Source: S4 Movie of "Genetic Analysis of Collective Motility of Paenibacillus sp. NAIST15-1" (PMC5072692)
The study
The authors work with a rod-shaped, spore-forming soil bacterium isolated from weed roots. They delete individual genes and compare how wild-type and mutant strains behave in liquid and on media of different agar concentrations, to learn which genes matter for movement over surfaces.

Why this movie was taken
It is part of the characterisation of a strain with an in-frame deletion of cmoA, a gene next to a cluster of flagellar genes. Mutant cells were spread on a 1.5% (hard) agar plate and incubated at 37°C for 5 h. Then 200 µl of water was poured onto the colonies and the cells were viewed immediately under a video light microscope. There is a single panel, with no fluorescent marker or stain; the cells appear as darker rods on a tan background, and flagella are not labelled. The movie is in real time, and the printed clock covers about 9 s. Scale bar 20 µm.

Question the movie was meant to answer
How do cmoA mutant cells grown on hard agar behave once they are in water, and do they move or not?

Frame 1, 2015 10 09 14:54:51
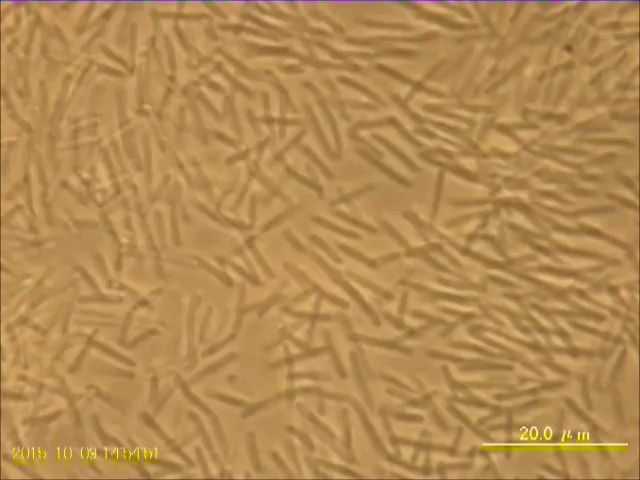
These are *Paenibacillus* rods, a soil bacterium that in related work swims and moves over surfaces with flagella spread around the cell body. Each flagellum is a helical filament turned by an ion-powered motor in the envelope, and neighbouring filaments can bundle to push the rod through fluid. On hard agar that thrust is not enough: cells also need a thin liquid layer to loosen the friction and capillary forces pinning them down. The mutant lacks *cmoA*, which lies beside flagellar genes. Adding water therefore separates two possible defects. Cells that swim when wetted must have working flagella, so the gene would matter for surface conditions. Cells that stay still, or only jiggle or drift, would point to the flagella themselves or to cells stuck together.

Now the mutants form a crowded, newly flooded population. Most rods are about 5–9 µm long, and some are joined or lined up end to end, probably after recent division. Many still lie side by side in rafts, as expected for rods growing or packing on a surface, while others cross at odd angles around cell-free gaps, so packing is already loose in places. Flooding, growth or active movement could each give that disorder, and a single frame cannot tell whether any cell is swimming.

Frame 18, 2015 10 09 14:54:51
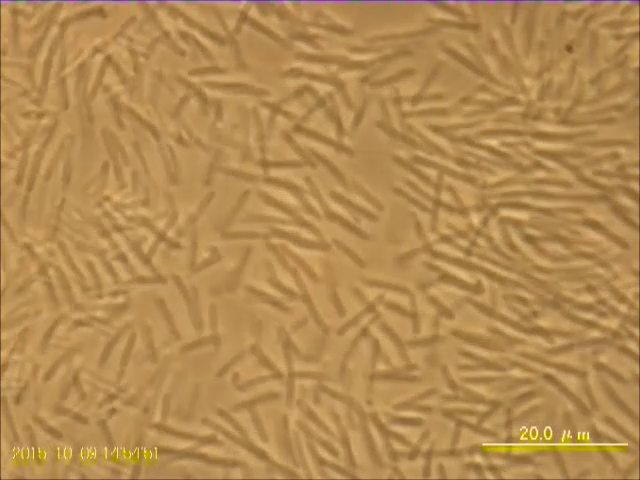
The mutant rods are on the move: within one clock second, nearly every neighbourhood in the crowd has reshuffled. Rods around the central gap have been replaced by others at new angles, small side-by-side rafts have formed and dispersed, and a fan of rods has opened at the upper right. Growth is far too slow for this, and Brownian motion should shift rods this long by only about a micrometre in that time.

A few rods, including an upright one beside the gap and a darker crossed pair nearby, hold their place while others pass, so the field itself is not sliding; these are probably stuck to the agar. Flow from the added water could still carry some cells, but the varied turning and regrouping of neighbours fits active swimming better. Working flagella are therefore likely without *cmoA*, at least once cells are wet. The rafts probably arise as crowded swimmers collide, align and drag one another through shared fluid.

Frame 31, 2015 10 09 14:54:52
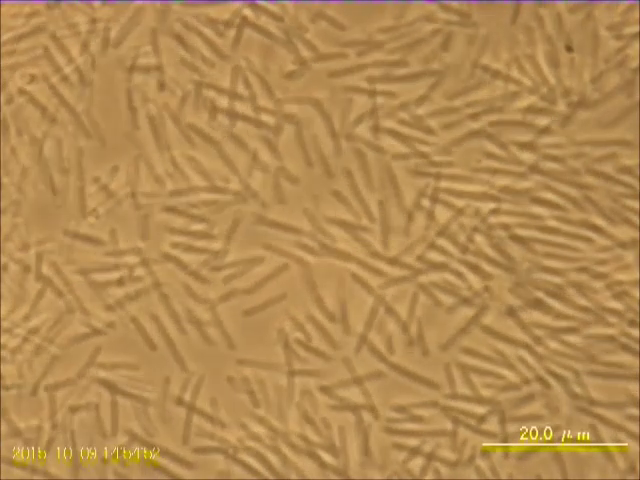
The *cmoA* mutant cells keep moving at full pace for another second, and at different rates and headings in different parts of the crowd. Rods from the centre of the colony push into the cell-free space beside the upright cell and fill it, while new clearings open further to the left. Motion in successive small steps, with rods turning as well as advancing, strengthens the case for flagellar thrust, though stirring by neighbours and residual flow probably contribute.

The upright cell and another rod in the lower centre again hold their places, so a few cells look stuck while most are free. The densest flank keeps its shared orientation, probably because crowded rods can slide along one another more easily than they can turn.

The authors' wider work describes CmoA as a large secreted protein that may draw water from agar or smooth the cell-surface interface. Movement once water is supplied fits that role, but without a dry comparison here this movie alone cannot prove it.

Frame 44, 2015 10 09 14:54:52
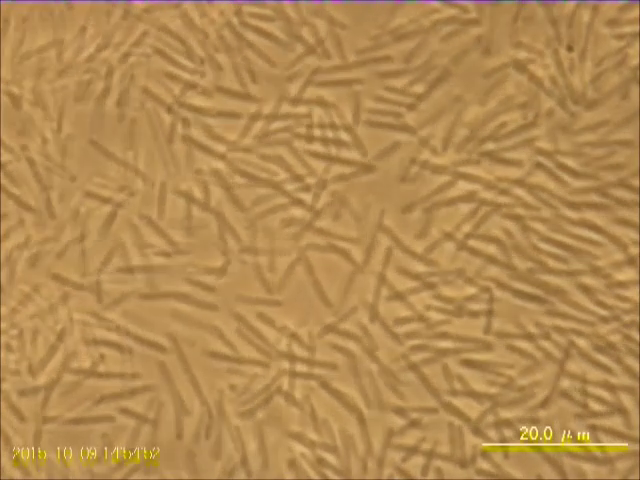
The *cmoA* mutants now move over and under one another as well as side by side, so the flooded film must be at least two cells deep in places. At the inner edge of the dense flank, slanting rods lie across the aligned rods in a lattice that shifts and loosens within the same clock second, while another lattice forms nearer the centre. A clearing opens beside the flank as the one in the lower centre-left is crossed by new rods. Such local and differing movements are hard to explain by one current of added water, and further support active swimming, although swimmers surely stir their neighbours too.

Cells also switch between held and free. The upright rod beside the gap, fixed for about a second, is lost among rods passing lengthwise through its place and has gone by the end, so its hold was probably brief. The upright rod in the lower centre stays put, and a thin upright rod comes to rest across the flank. The fan at the upper right also persists around the same hub, probably because its cells are jammed or stuck there. The flank's shared orientation lasts even as its members shift, so alignment outlives individual contacts, probably through steric crowding.

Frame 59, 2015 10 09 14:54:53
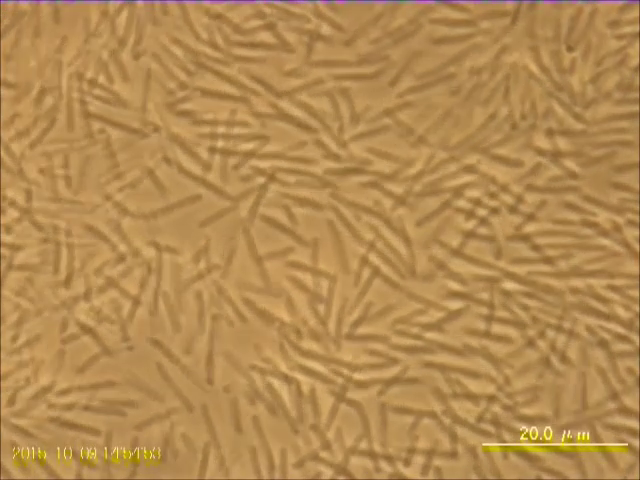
The *cmoA* mutants are swimming lengthwise, some in files along shared paths. Slanted rods follow one another end-first through the former gap beside the flank, where the upright cell was held earlier. Clearly moving patches of cells advance at about 15–25 µm/s, two or three body lengths each second, and about three-quarters of them move within 30° of the rods' long axis, against just under half expected if heading and orientation were unrelated.

Patches move both ways along the same axis, and averaged over the field the motion is only about 1 µm/s, so one current of added water cannot be carrying them. End-first travel in opposing directions is what flagellar thrust predicts. Followers probably keep their heading because neighbours steer them and leading cells draw fluid along.

The central gap has filled while clearings open to the left, and the fan at the upper right has largely dispersed, so its cells were at most briefly jammed. New lattices at the flank's inner edge show that layered crossing continues.

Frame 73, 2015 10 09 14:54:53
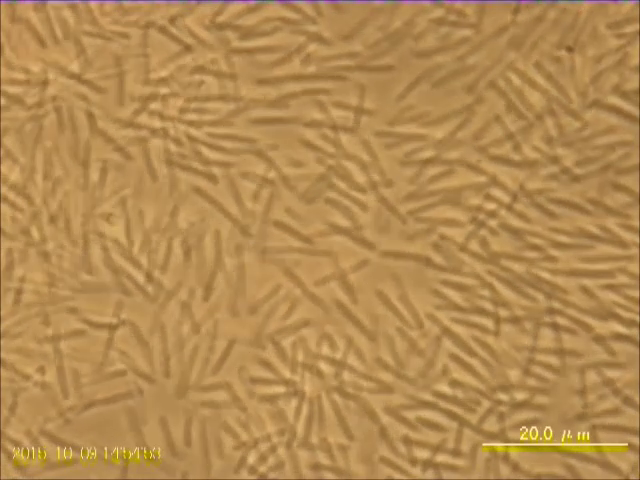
The *cmoA* mutants travel as short-lived cohorts as well as singly. In the lower centre, a small raft of slanted rods crosses rods lying side-to-side, making a lattice that then splays into a rosette around a crowded hub, all within the same clock second. A similar radial cluster gathers at the upper left, while the centre thins into scattered rods. Rosettes that assemble this fast from moving cells are more likely passing collisions between layers than cells glued together. Rods pointing inward may be converging or leaving; without a visible front end or flagella, that cannot be told here.

At the dense flank's inner edge, the lattice loosens and then re-forms at almost the same spot, probably as successive groups cross there. The flank keeps its orientation, and at the upper right a slanted parallel raft has replaced the fan. Local grouping probably reflects steric alignment and shared fluid stirring among swimmers, so loss of *cmoA* does not visibly prevent coordinated movement in water.

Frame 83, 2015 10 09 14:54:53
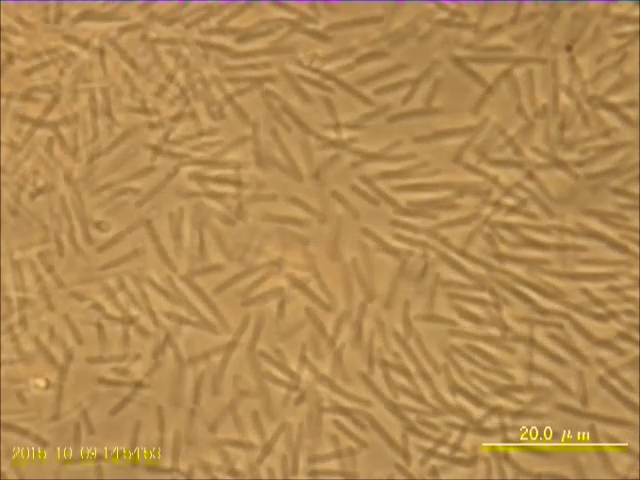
The *cmoA* mutants break up their earlier groupings while still swimming, so contacts between them are temporary. The lower-centre rosette keeps its hub for most of this interval, then opens into scattered slanted rods, and the radial cluster at the upper left gives way to crossing layers. Cells glued together would have moved as one clump, so this supports collision and short-lived jamming. Below the upper-left raft, obliquely pointing rods enter cleared space within a fraction of a second.

Not everything is moving. The thin upright rod that came to rest across the dense flank a second earlier stays in place through the whole interval, and a slanted rod within the lattice at the flank's inner edge is held too, so my idea that successive groups pass there may not explain it fully. Some of these cells are probably held at the agar or another surface while others slide past. A small round body among the left-hand rods also barely shifts. It is probably a cell standing on one end, or a spore; because it may be attached, its stillness says nothing about flow.

The flank remains aligned, with slanted files now running from it toward the centre, probably through steric guidance.

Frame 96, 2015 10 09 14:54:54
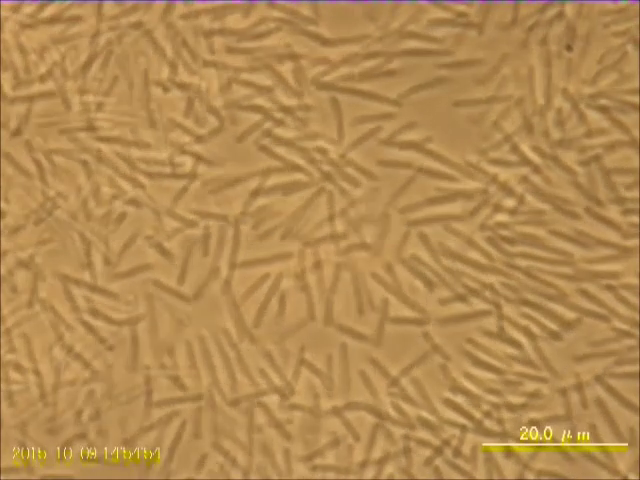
The *cmoA* mutants keep swimming, and contrast between pinned and free cells is now clearer. A slightly curved upright rod just above the centre holds its place through the whole interval while its neighbours turn over around it, so it is probably stuck to the agar by one side or end. The thin upright rod crossing the dense flank also keeps its place, tilting a little as flank cells press past, which suggests that one part of it is anchored and the rest can swing.

Below and beside the curved rod, two slanted rods stay roughly end to end along one path, as a file or a recently divided pair, until other cells cross them and build a lattice. A parallel raft has assembled in the lower left-centre, while cells leave a wider clearing at the upper right and a new gap inside the dense flank, so the flank is loosening locally although its orientation persists.

A bright round body at the lower left stays put for most of the interval and then disappears within a frame or two. A rod standing on end and tipping over would do this, although a spore leaving focus is possible.

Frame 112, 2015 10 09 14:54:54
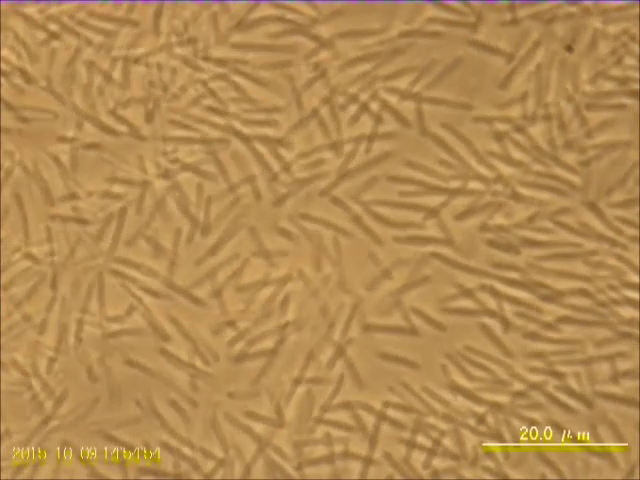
The *cmoA* mutants keep swimming and repeatedly form and dissolve ordered groups, with no sign of slowing. Just right of centre, a stack of parallel rods assembles with upright rods crossing it, holds its grid for a few tenths of a second, then breaks into chevrons of obliquely meeting cells. Two crossed layers sliding past each other would explain this better than one flat sheet. On the left, upright rods line up as a raft, then give way to a splay around a small hub, while the earlier lower raft disperses and leaves a clearing.

The upper-right clearing shrinks as rods enter it. The flank stays aligned, but its inner rods now lie flatter, so neighbours seem to turn together, probably through steric contact and shared fluid stirring.

Crossing cells partly cover the curved rod above the centre, but a rod in the same place and posture can be made out again at the end, and the upright rod in the flank has not moved on either, so both are probably attached. A bright round body appears briefly at the lower left; it may be a rod tipped on end or a spore.

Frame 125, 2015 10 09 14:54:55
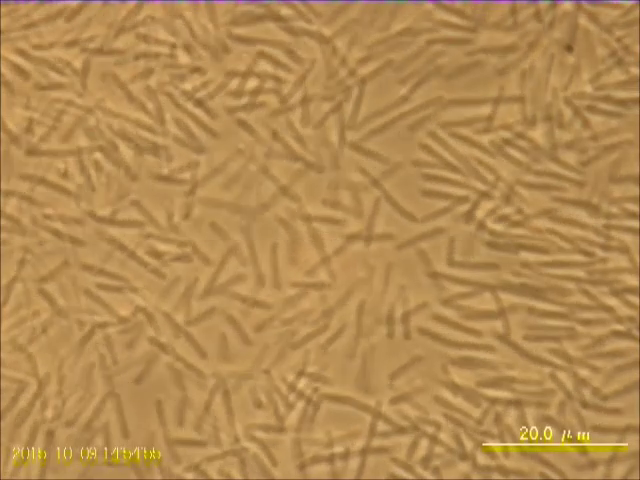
The *cmoA* mutants are still swimming vigorously, and the movement spreads cells out as well as gathering them. The chevrons right of centre break up within this half second, leaving the centre as thinly scattered rods at many angles. Slanted rods meanwhile fill much of the upper-right clearing. Cells in sparse areas meet fewer neighbours to align them, which probably explains the mixed headings there. Some central rods look faint beside sharp ones, consistent with cells at different depths in the water film.

The flank remains aligned around its held upright rod, but at its inner edge obliquely arriving rods gather into a small crossed knot, probably where incoming swimmers meet packed rods and jam briefly.

On the left, a bright round body appears and barely shifts for a few tenths of a second while rods reorganise around it, then dims. A rod held by one end and tipped upright could do this, as could a spore leaving focus. If it is attached it would stay still in a current too, so it does not test for flow.

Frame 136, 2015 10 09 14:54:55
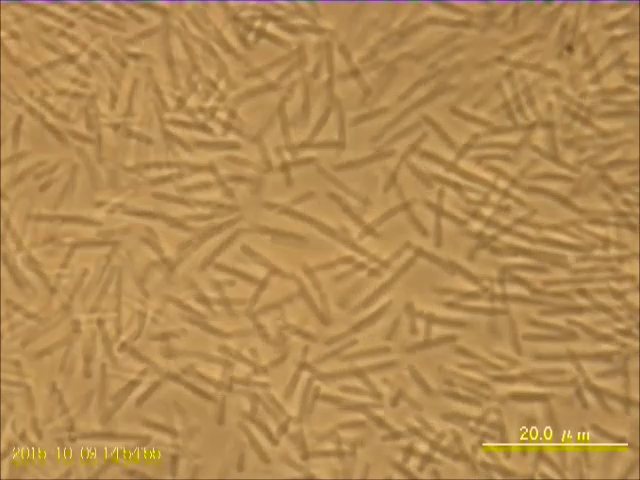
The *cmoA* mutants refill the sparse centre they had just left. Slanted and end-to-end rods spread across it in under half a second, so the thinning I described was a passing fluctuation, not lasting dispersal. In other dense swimming bacteria, cells that align and travel in groups produce similar swings in local density, because each group leaves a gap behind it that others enter.

On the left, rods splay into a fan with their ends toward open space, hold it briefly, then give way to flatter rods crossing the same area. Just above, a crossed knot outlasts the fan, probably where layers overlap and movement is partly jammed.

Mobility remains uneven. In the lower centre, a small cluster of upright rods keeps nearly the same place through most of the interval while its neighbours change, so some cells are probably attached or wedged. The slanted raft near the upper right and the flank both keep their alignment, although the lattice at the flank's inner edge is rebuilt.

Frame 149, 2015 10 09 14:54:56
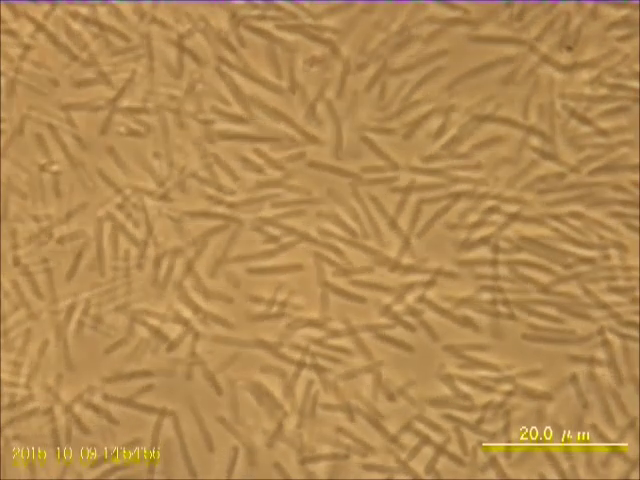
The *cmoA* mutants keep swimming at full pace around a few cells that do not move, so free and anchored states coexist. Just below the centre, an upright rod holds its position and angle for most of this interval, later with a slanted rod fixed beside it, while neighbours are exchanged. Above the centre, the curved upright rod also stays put; a rod in that place and posture has been there for more than two seconds, so attachment to the agar is likely. Such cells may have idle flagella, or motors too weak to break adhesion; the movie cannot tell which.

A clearing opens beneath the curved rod, then free cells refill it, one entering end-first, as expected for flagellar thrust. At the dense flank's inner edge, crossed rods form a lattice for a few tenths of a second, which dissolves into flatter rods while a small knot appears nearer the centre, probably because one layer slid off the other. The flank stays aligned.

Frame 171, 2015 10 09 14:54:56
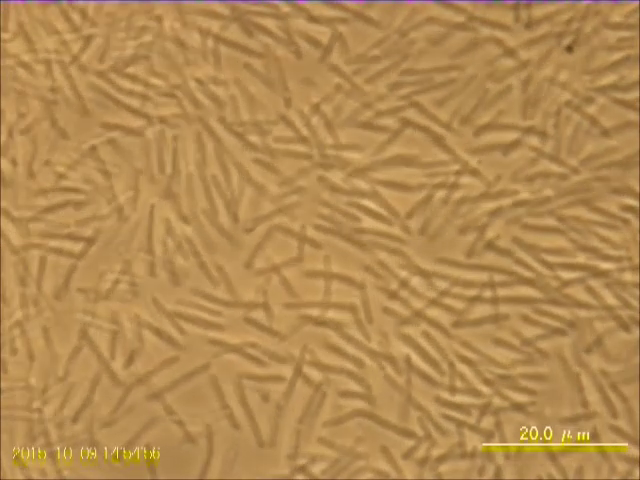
The *cmoA* mutants keep swimming, but a patch just below the centre shows that some cells really are held. The upright rod there stays in nearly the same place and orientation for a second interval running, while almost all its neighbours are exchanged. A short upright rod to its left also stays put later on, and a slanted one between them shifts only slightly, so the agar surface probably retains several cells in this spot.

Free cells sweep past this patch. Rods above it line up in an arch, leaving a thinly populated pocket around the held cells, then disperse as others enter. Swimmers may be deflected by held cells, or the pocket may be one of the usual density fluctuations.

A crossed stack right of centre dissolves within a few tenths of a second, and a slanted raft gathers below it. The curved rod above the centre is no longer recognisable, so its attachment was temporary or it is now obscured. The flank stays broadly aligned.

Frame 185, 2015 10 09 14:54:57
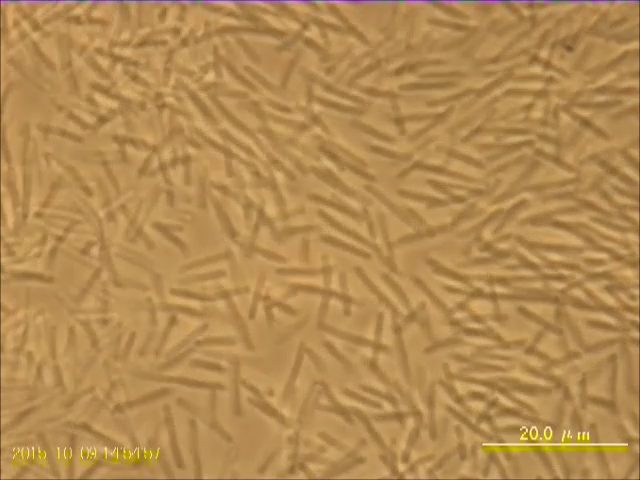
The *cmoA* mutants continue to swim at full pace, and the held patch just below the centre now gives the best evidence that anchored and free cells occupy different depths. The upright rod there keeps its place for a third interval, as does the short rod to its left, while a succession of flat-lying rods crosses the upright one. Those cells probably slide over it in the water film, so it is more likely attached to the agar than wedged between neighbours.

Above the patch, a raft of slanted rods lengthens into a broad band running from the upper left to the centre, while the upright raft on its left thins into a clearing. Rods in this band keep a shared heading for several tenths of a second even as members change, probably through steric alignment and shared fluid motion. Right of centre, rods briefly converge on a hub, then spread into looser slanted rows, again pointing to transient jamming. The flank remains aligned, with flatter rods replacing oblique ones along its lower inner edge.

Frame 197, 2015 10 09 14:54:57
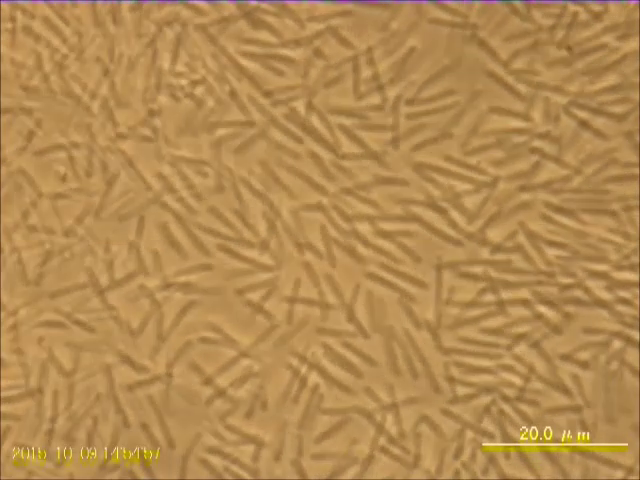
The *cmoA* mutants keep swimming, and the broad slanted band pushes into the clearing on its left, refilling it within about half a second. Rods along the band's lower edge first splay into a fan, some meeting at a small hub where other cells cross, then settle into loose slanted rows as the hub dissolves. Cells leaving a crowded group probably lose the neighbours that kept them parallel, then realign as they meet others. Much of the band's heading survives this exchange of members.

The held patch below the centre now looks different: an upright rod stays close to its old place for most of the interval, but by the end slanted and flat-lying rods occupy the spot. After about a second and a half in one place it has either come loose or been hidden. In the lower centre, a slanted rod and its near-parallel neighbours stay where they were, so other cells remain held.

On the left, a bright round body again appears at the place where others showed at :55 and :56, barely moves while rods regroup around it, then dims. Repeated appearance at one spot, earlier with a short tail to one side, suggests a single rod held by one end that tips in and out of view, although a spore is not excluded. The flank stays aligned.

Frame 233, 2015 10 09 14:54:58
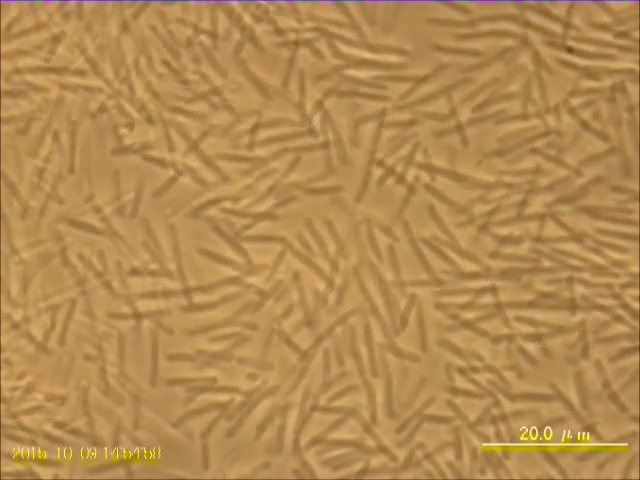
The *cmoA* mutants keep swimming, and the broad slanted band now breaks up, showing that a shared heading can outlast the exchange of individual members but not for long. The band holds its direction for roughly the first half of the interval, with rods replaced along it. Flatter rods then cross it and, by the end, rods tilted the opposite way occupy much of its former path. So rapid a reversal of local order suggests that newly arriving groups displaced or reoriented the band, probably through collisions and shared fluid stirring; a steady current would have kept the heading.

A clearing in the lower left-centre fills with a loose raft of flat-lying rods, while a small crossed knot forms right of centre. Beside that raft, a round body barely shifts while neighbouring rods change; it may be a spore or an end-on cell held at the surface. The flank stays broadly aligned, with its upright rod still in place and no sign that motility is fading.

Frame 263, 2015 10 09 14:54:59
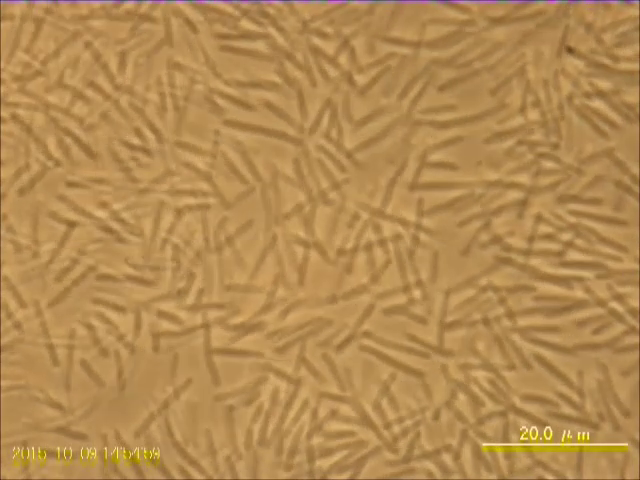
The *cmoA* mutants are still swimming vigorously, and local alignment left of centre turns over several times in under a second. Flat-lying rods first gather into a parallel raft where the slanted band broke up. A tilted raft replaces it, then a regular lattice of crossed rods forms nearer the centre, holds for one or two tenths of a second and dissolves into rods at mixed angles. Groups probably meet there from different directions, with some crossing at different depths and others colliding and turning. Ordinary Brownian rotation would be too slow to reorient rods this long so quickly.

At the upper right, upright rods collect into a small cluster, while a clearing opens at the lower left. The flank remains broadly aligned.

After about eight seconds, the movie shows no visible decline. Loss of *cmoA* therefore does not prevent motility once cells are wet, which strongly suggests working flagella, although these are not visible. Whether the same cells were immobile before flooding requires the dry comparison.

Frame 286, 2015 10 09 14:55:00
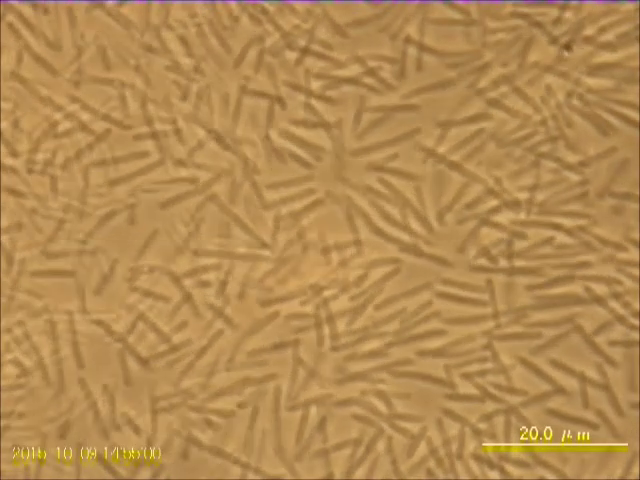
The *cmoA* mutants are still swimming as the clock reaches nine seconds, and a raft that forms in the upper centre turns into a rosette in under a second. Slanted rods first gather there side by side and the raft lengthens toward the dense flank. It then splays until rods radiate around a nearly empty hub. Earlier rosettes had crowded hubs that suggested jamming, but this one looks more like cells spreading from a shared point or stopping short of it. Without visible cell fronts, the direction is uncertain.

Alignment also spreads: flat-lying and gently slanted rods now extend from the flank across much of the lower centre, where steeper rods had stood. Incoming swimmers were probably turned parallel by contact and shared fluid motion. Upright rods enter the lower-left clearing. The thin upright rod that came to rest across the flank at :52 is still there, so a cell can stay held for eight seconds while swimmers stream past it.

Wetted mutants therefore remain motile throughout, favouring a surface-related role for CmoA over loss of flagellar function.

